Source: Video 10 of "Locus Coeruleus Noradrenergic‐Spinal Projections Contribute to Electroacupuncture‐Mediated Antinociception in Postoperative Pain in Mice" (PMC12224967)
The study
The authors cut the skin and muscle of one hindpaw (plantar incision, a model of postoperative pain), give some mice electroacupuncture at the ST36 point, and test how noradrenergic neurons of the locus coeruleus and their spinal targets are involved.

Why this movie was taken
It belongs to a set (Videos 9-11) imaging single excitatory neurons in the lumbar spinal dorsal horn of live mice through a GRIN lens miniscope while the hindpaw skin is pinched. The set covers control, incision, and incision plus electroacupuncture; this one is probably incision alone, judged from order only. Neurons carry GCaMP6s (AAV9, CaMKII promoter), brighter when calcium rises. Left: motion-corrected fluorescence, greyscale. Right: the same field as DFF (change relative to baseline), with orange outlines of manual regions of interest. Bottom: calcium traces of three regions, with a time axis; the whole traces are displayed throughout. The player clock runs to about 178 s. No scale bar; pinch times are not marked.

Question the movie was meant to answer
Do individual dorsal horn neurons change their calcium signal when the paw is pinched, and if so, which ones, when and how strongly?

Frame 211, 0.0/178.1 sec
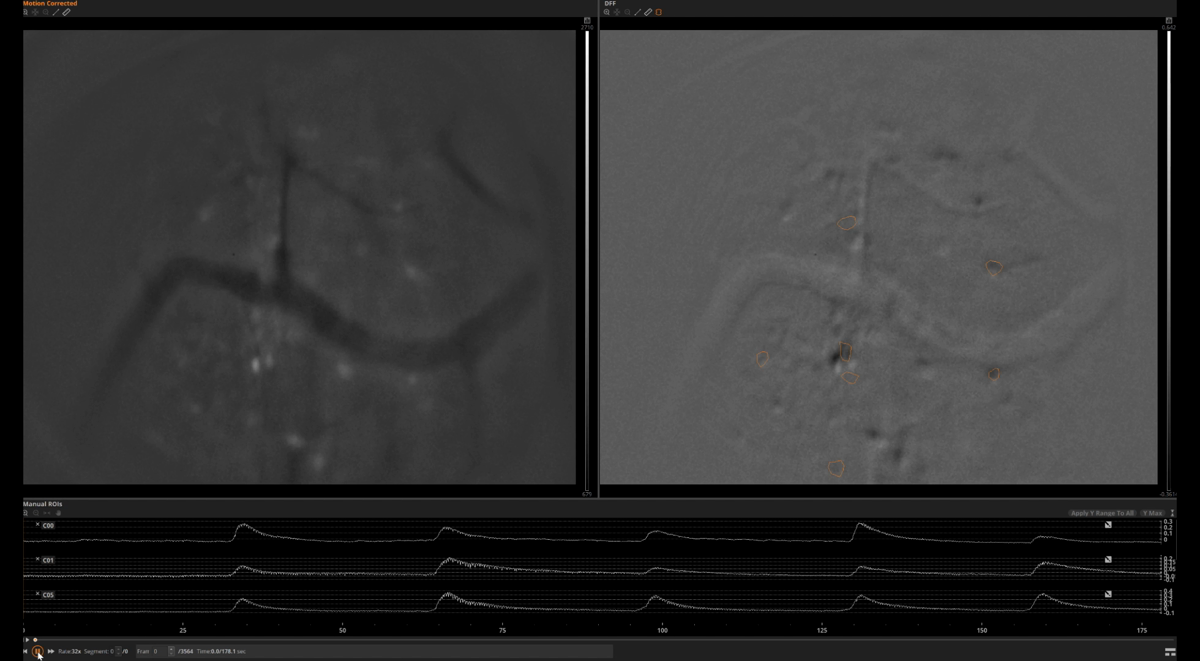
The excitatory neurons of the lumbar dorsal horn are close to rest, before any evident response to a pinch. These cells form the first central relay for pain: in other work, pinch-activated nociceptors release glutamate onto dorsal horn circuits, excitatory interneurons and projection neurons carry the signal onward, and local inhibition and descending noradrenaline from the locus coeruleus restrain it. Firing opens voltage-gated calcium channels, so GCaMP6s brightens within a fraction of a second and fades over seconds. The title cards place these pinches after plantar incision (PI), which would be expected to sensitise this relay; the pinches test how strongly each cell is driven.

Scattered small bright spots are probably GCaMP6s-expressing somata, lying among blood vessels that look dark because blood carries no indicator and absorbs light. In DFF, none of the seven outlined regions stands out as active, and the three traces start flat. Adjacent dark-light pairs and vessel edges show slight tissue displacement, perhaps from breathing, rather than calcium change.

The full traces already show five transients, near 34, 66, 99, 131 and 160 s, largely shared by all three regions but differing in size. That rhythm fits repeated pinches, though shared timing alone cannot exclude movement or a common background signal.

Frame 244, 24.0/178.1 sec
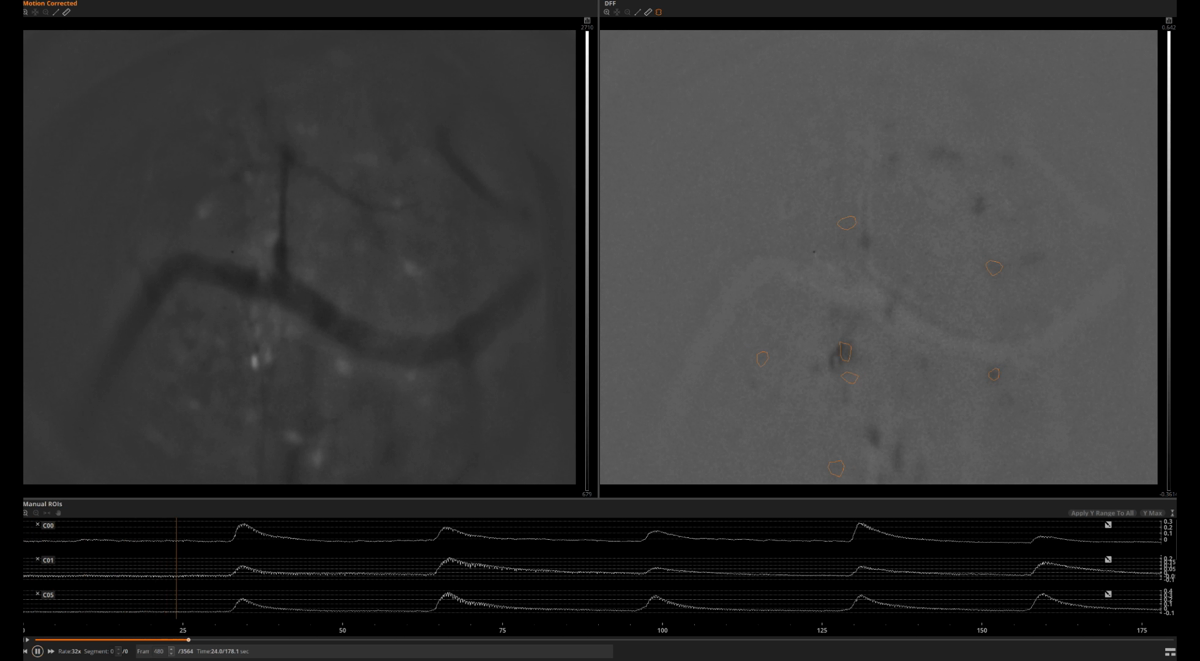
The excitatory dorsal horn neurons stay close to rest for these 24 s, with one small exception. The outlined soma inside the curve of the main vessel, well away from the thin vessel, brightens by about 0.04 near 9.6 s and is back at its earlier level by about 17 s. C00 shows the matching tiny rise, so C00 probably reports this cell, while C01 and C05 stay almost flat. A brief, largely solitary rise fits a few spontaneous spikes in one neuron rather than a pinch. The rest of the field shows little spontaneous synchronous firing, at least at the sensitivity of GCaMP6s, which can miss isolated spikes. After incision, then, sensitisation has not produced obvious ongoing bursts in the three traced cells; it could still show in how they respond to input.

The embossed light-dark relief fades within about 2 s and only faintly returns along vessel edges, supporting brief tissue movement. The dark DFF spots persist, however, and several match bright somata in the raw image, so I would no longer attribute them all to movement. Probably the baseline is averaged over the whole recording, including later transients, so cells that will respond now sit below it. If so, responsive cells extend beyond the outlined ones; slow drift in focus or brightness is an alternative.

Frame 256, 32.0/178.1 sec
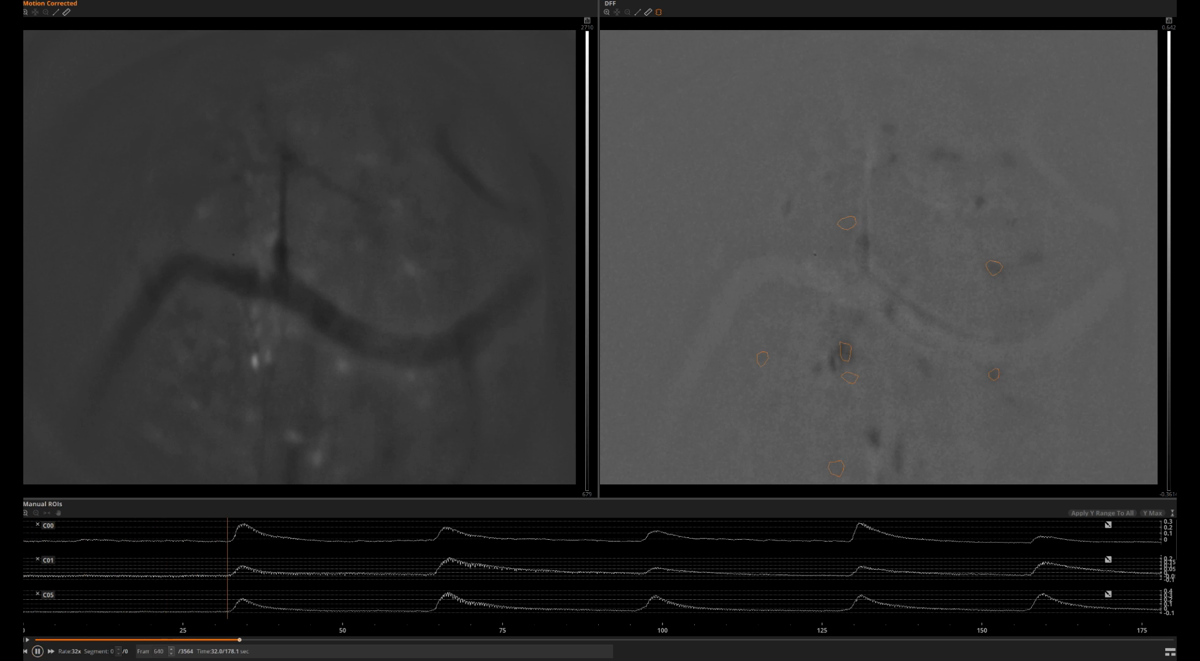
The dorsal horn neurons are still at rest, on the verge of their first shared response. C00, C01 and C05 stay flat up to the cursor, and no outlined cell brightens. The upstroke in the traces begins within about the next second, so the first pinch, if that is the cause, probably comes at about this moment.

The tissue itself shifts slightly at 32 s: light-dark relief sharpens along both the main vessel and its thin branch, after being weaker over the preceding seconds. This could be the paw being handled, a reflex contraction or simply a breath; similar relief at the start of the recording came with no transient, so it cannot be used to time the pinch. Because the traces stay flat during this shift, displacement of this size is not enough to produce a transient, which modestly favours real calcium entry for the coming rise. A larger movement during the pinch remains possible.

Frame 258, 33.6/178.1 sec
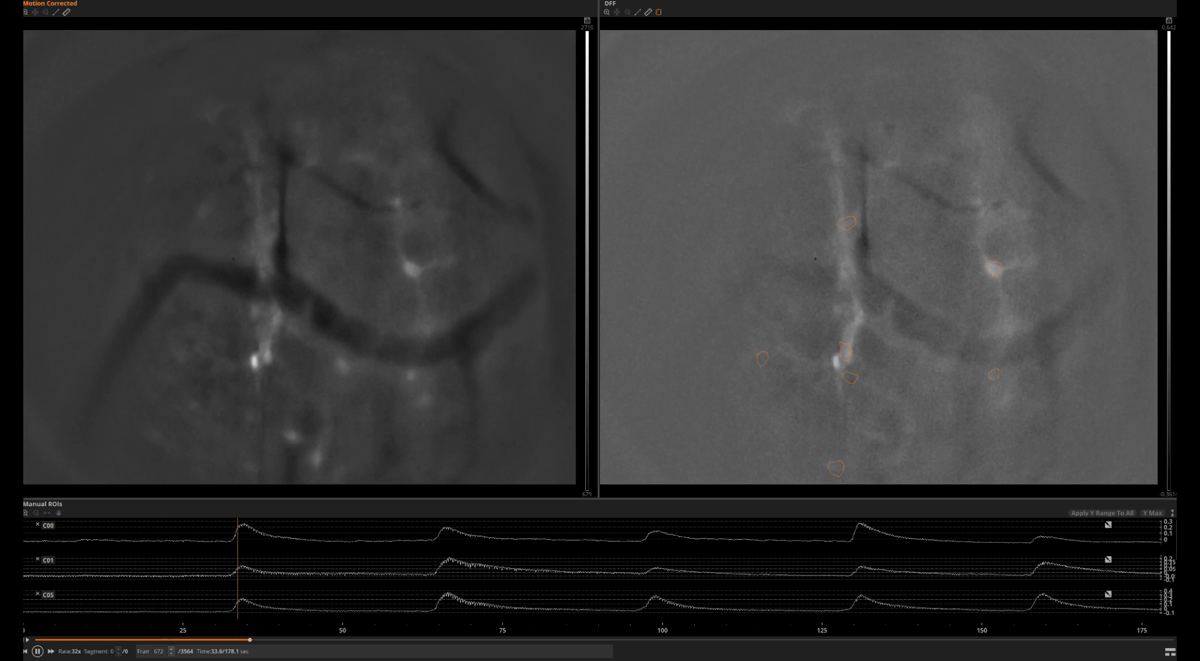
The dorsal horn neurons now fire together in their first shared response, probably to the first pinch. C00, C01 and C05 all climb steeply within 1.6 s and are near their peaks, as expected if a burst of nociceptor input drives spiking and calcium enters faster than the cells can clear it.

The response is selective. One outlined soma brightens strongly, together with branches that look like its dendrites, while the isolated outlined cell on the far side of the thin vessel and the outlined cell at the field's edge barely change. An unoutlined soma beside another region becomes the brightest in DFF. Long bands also light up, probably bundled dendrites and axons plus out-of-focus cells; they may leak signal into nearby regions and exaggerate synchrony.

The vessels hold their positions, so displacement alone cannot explain these gains. Several previously dark spots brighten or merge into the background, supporting the whole-recording baseline suggested earlier.

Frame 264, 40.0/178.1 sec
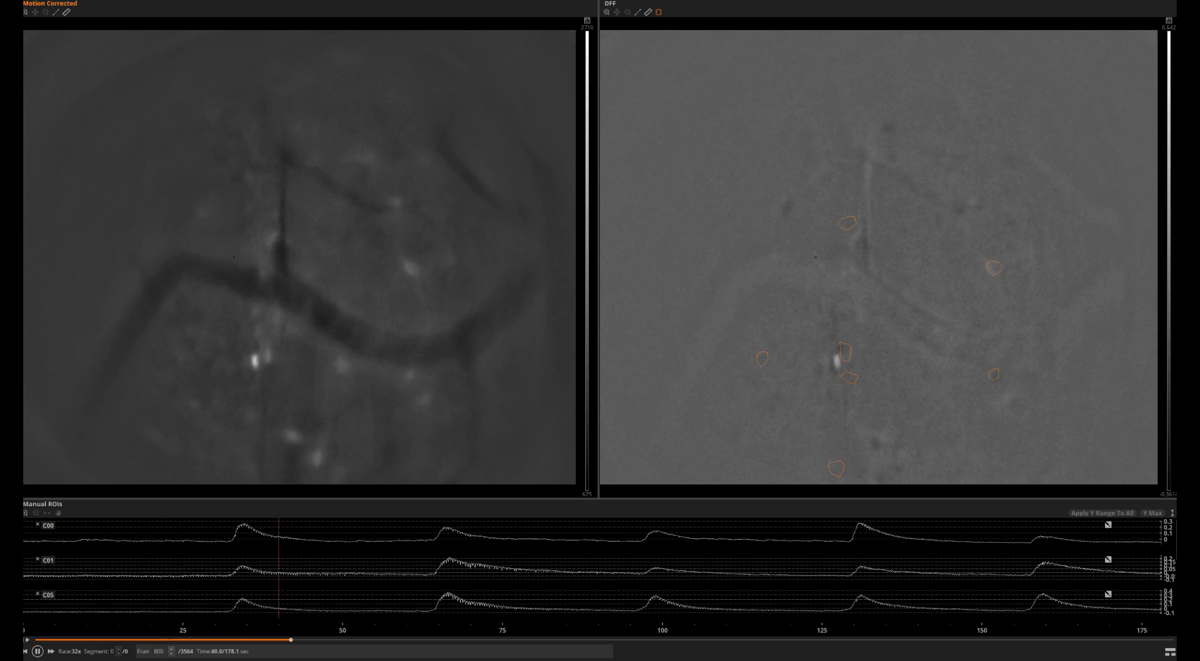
The dorsal horn neurons finish their first shared response and recover. Recruitment is still spreading at about 35 s: the branched outlined neuron's processes light up with bead-like swellings that could be other somata, and cells beyond the main vessel, faint at 33.6 s, brighten. By about 37 s the broad bands are dimming, and by 40 s most cells are back near rest. C00 falls quickly and then keeps a shallow tail. Firing has probably largely stopped, leaving pumps to extrude calcium and GCaMP6s to release it; local inhibition may help end the burst, but this signal cannot show it.

The unoutlined soma beside the paired regions stays bright at 40 s. It may be afterdischarging, as sensitised dorsal horn neurons can, or clearing calcium slowly; without its trace or the pinch duration, these cannot be separated.

Dark spots reappear and vessels look slightly lighter than the tissue in DFF, further supporting a whole-recording baseline.

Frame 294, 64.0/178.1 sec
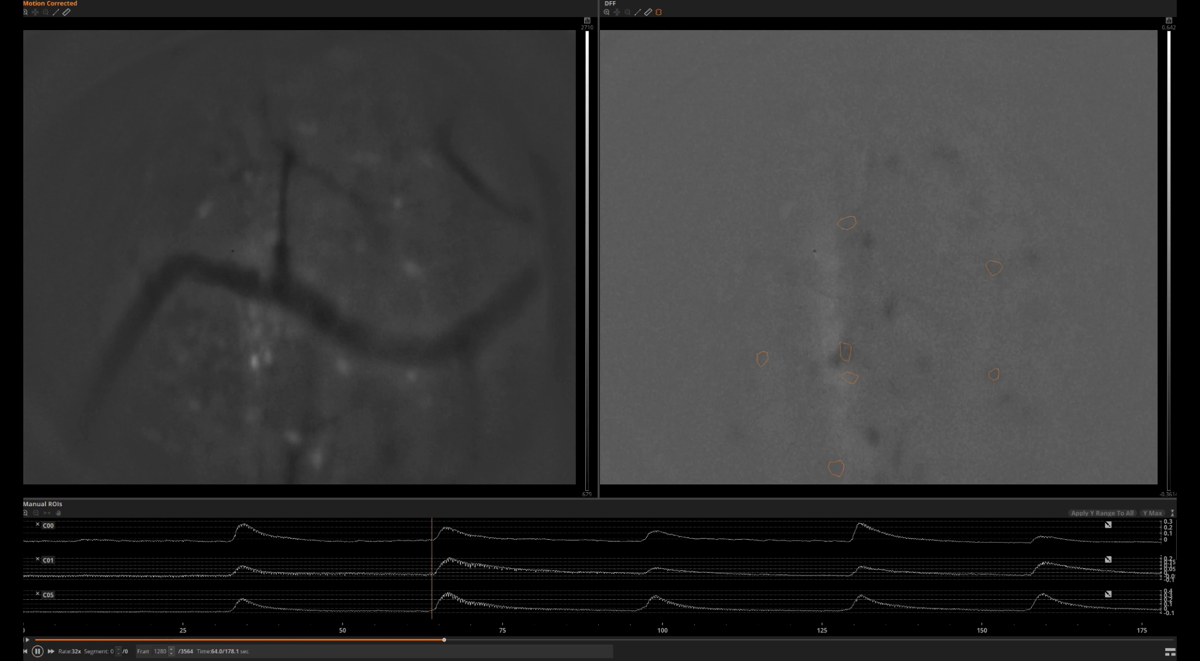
The dorsal horn network recovers fully, then begins its second shared response at 64 s. The unoutlined soma beside the paired regions is the slowest to recover: it is still bright at 44 s, faint by 48 s and below baseline by 60 s. Neighbours, apart from a few faint cells beyond the thin vessel at 44 s, had already settled. GCaMP6s decay alone should be similar across cells, so this cell probably kept firing for some seconds (afterdischarge), although a larger calcium load or stronger buffering would also delay it.

At 64 s a long, diffuse band beside the paired regions brightens while that soma stays dark and the traces are only starting to rise. Input is probably first activating dendrites, axons or deeper cells there. The vessel edges show little relief, so movement is an unlikely cause. Because the soma and band can separate, the soma's earlier glow was mostly its own. Many responsive cells are again dark, as a whole-recording baseline predicts.

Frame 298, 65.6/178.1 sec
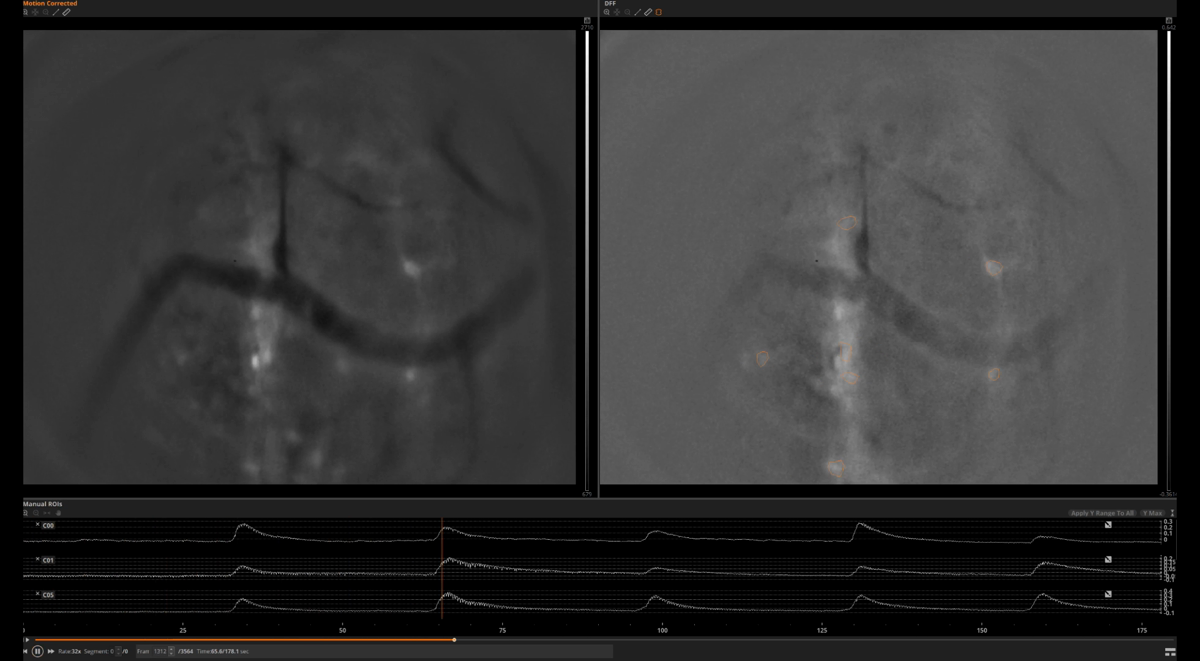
The dorsal horn network is now fully engaged in its second shared response, as expected if another pinch delivers a new volley of nociceptor input. The faint band of 64 s has become the brightest structure and appears interrupted where the main vessel crosses, so it probably lies beneath it.

Recruitment has shifted. The isolated cell and the outlined cell at the field's edge, almost silent in the first response, now brighten within 1.6 s. The lower paired region lights up too, though much of its gain is probably band signal. The branched outlined neuron also responds again with a process, but C00 is near a smaller peak than the first time, whereas C01 and C05 are still climbing toward larger ones. A single shared background would not rescale them in opposite directions. A pinch on slightly different skin could drive a different set of cells, and shifting local inhibition could contribute. Whether this reflects sensitisation is unclear without knowing the pinch force.

The formerly slow soma still shows a dark streak beside the paired regions, so it may lag. The vessels look darker in DFF without changing position, so contrast against the brightening tissue or slight dilation is likelier than displacement.

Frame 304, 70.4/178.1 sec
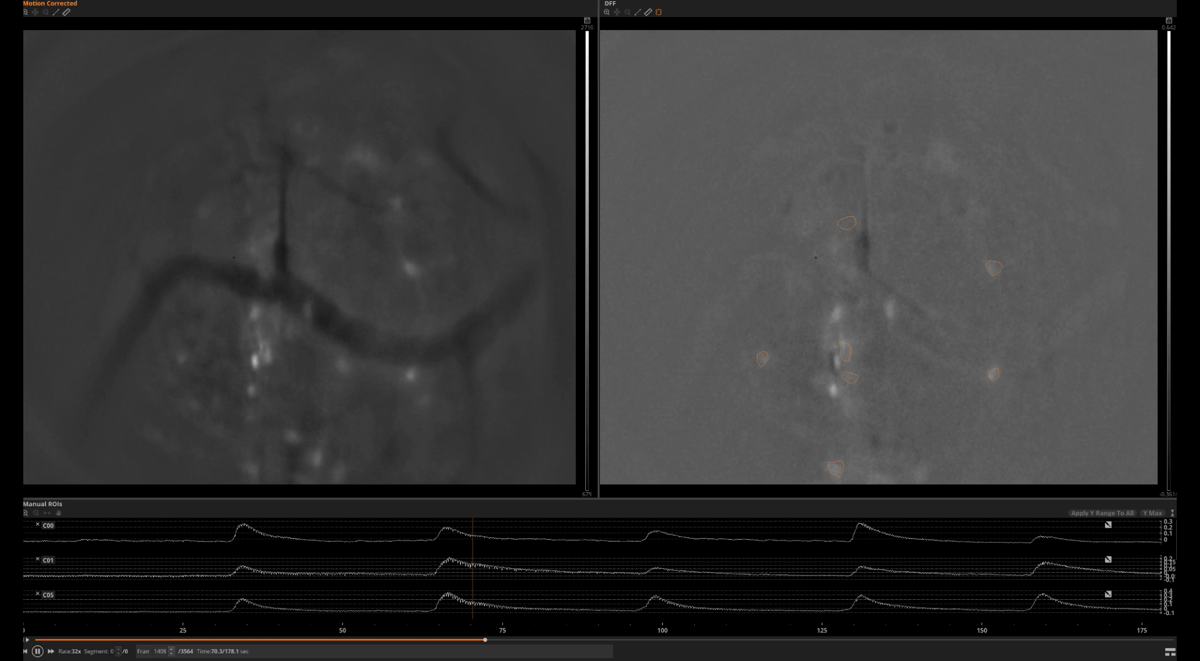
The dorsal horn network peaks at about 67 s and then shuts down unevenly. At the peak the response spreads from the long band to compact cells beside and beyond the main vessel. The isolated cell and the outlined cell at the field's edge, which had barely responded in the first event, are now clearly lit as compact somata, and the lower paired region glows within the band. The branched neuron's process brightens as well, while the outlined cell nearest the thin vessel rises only modestly. This pinch has therefore reached a different mix of neurons from the first, perhaps through another patch of skin or a stronger stimulus.

By 69 s the band and the branched neuron's process have mostly faded, while the edge cell, the isolated cell and several unoutlined somata around the main vessel and paired regions outlast them to 70.4 s. Thin processes clear calcium quickly because of their high surface-to-volume ratio, whereas these somata may hold more calcium or still be firing. C01 and C05 remain elevated as they fall.

The vessels darken at the peak and largely revert by 70.4 s without shifting, probably too quickly for blood-flow changes alone. Contrast against the brightened tissue, exaggerated by background filtering, is the likelier cause; the unequal recovery of neighbouring cells argues for real calcium signals.

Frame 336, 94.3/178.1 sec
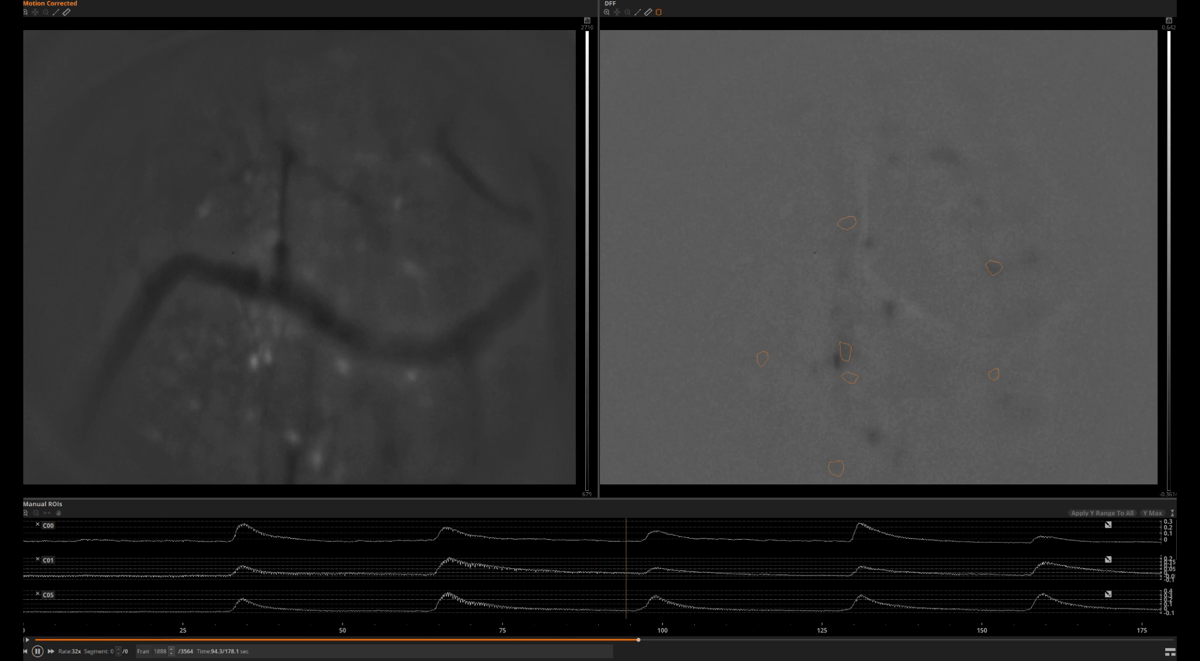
The dorsal horn network slowly returns to rest after its second, stronger response and stays quiet until just before the third. Recovery differs between cells: C00 and C05 fall to half their peaks in about 3 s, whereas C01 takes about 7 s and trails down over some 15-20 s.

Cells beside the paired regions still glow at about 74 s and fade by about 82 s. The outlined soma across the main vessel from the branched neuron outlasts them, remaining faintly bright at about 82 s, then falling to baseline by about 86 s. Its slow course matches C01, so C01 probably reports this cell. GCaMP6s decay alone should not last this long, so afterdischarge or slow clearance of a larger calcium load is likely.

The soma that recovered slowest last time shows no clear prolonged glow here. That weakens strong buffering as a fixed explanation for its earlier delay and favours event-dependent firing, although neighbouring signal and movement obscure it.

By 94.3 s responsive somata are dark again, so even this larger response leaves no obvious sustained activity.

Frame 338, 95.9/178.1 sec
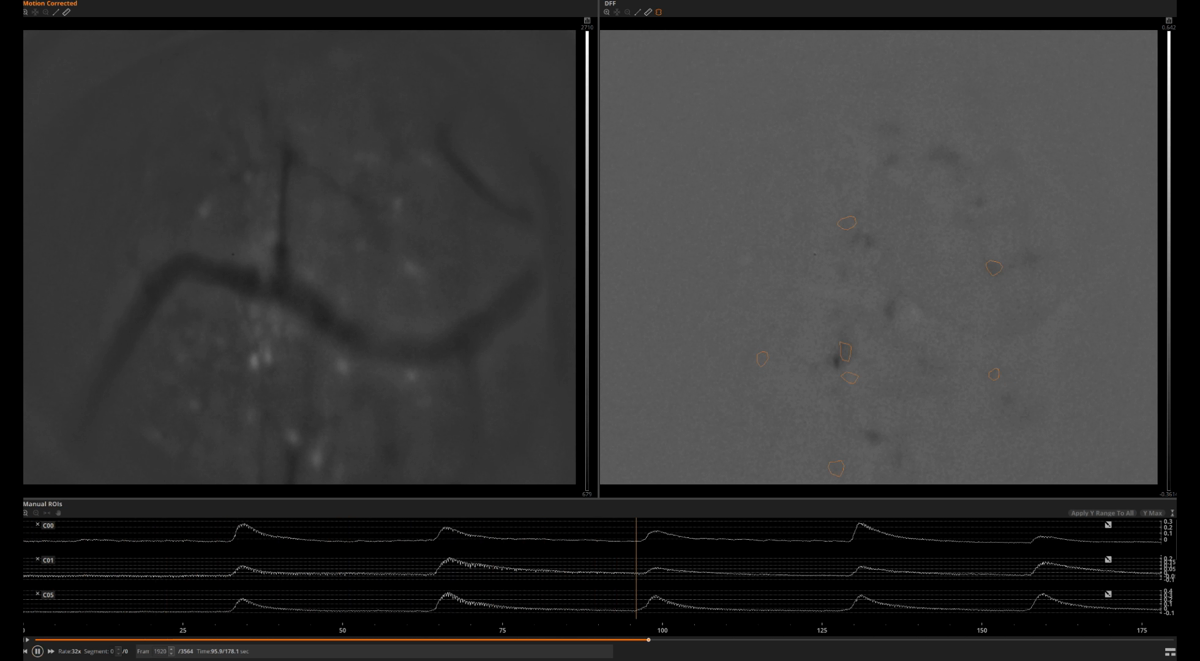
The dorsal horn neurons remain at rest for these 1.6 s, just ahead of their third shared response. C00, C01 and C05 stay flat up to the cursor and turn upward only about a second later, and no outlined cell brightens. The responsive somata beside the paired regions and around the main vessel stay below their whole-recording baseline, so no early recruitment is visible, unlike the band that lit up at the start of the second event.

The pale streak along the main vessel gives way to a small pale patch that still lies over the vessel, so slight tissue movement or blood flow explains it better than neuronal calcium.

C00 and C05 have essentially reset, so leftover calcium should contribute little to their next peaks. C01 sits marginally above its level before the fourth response, which could be a slow residue of the second event or drift.

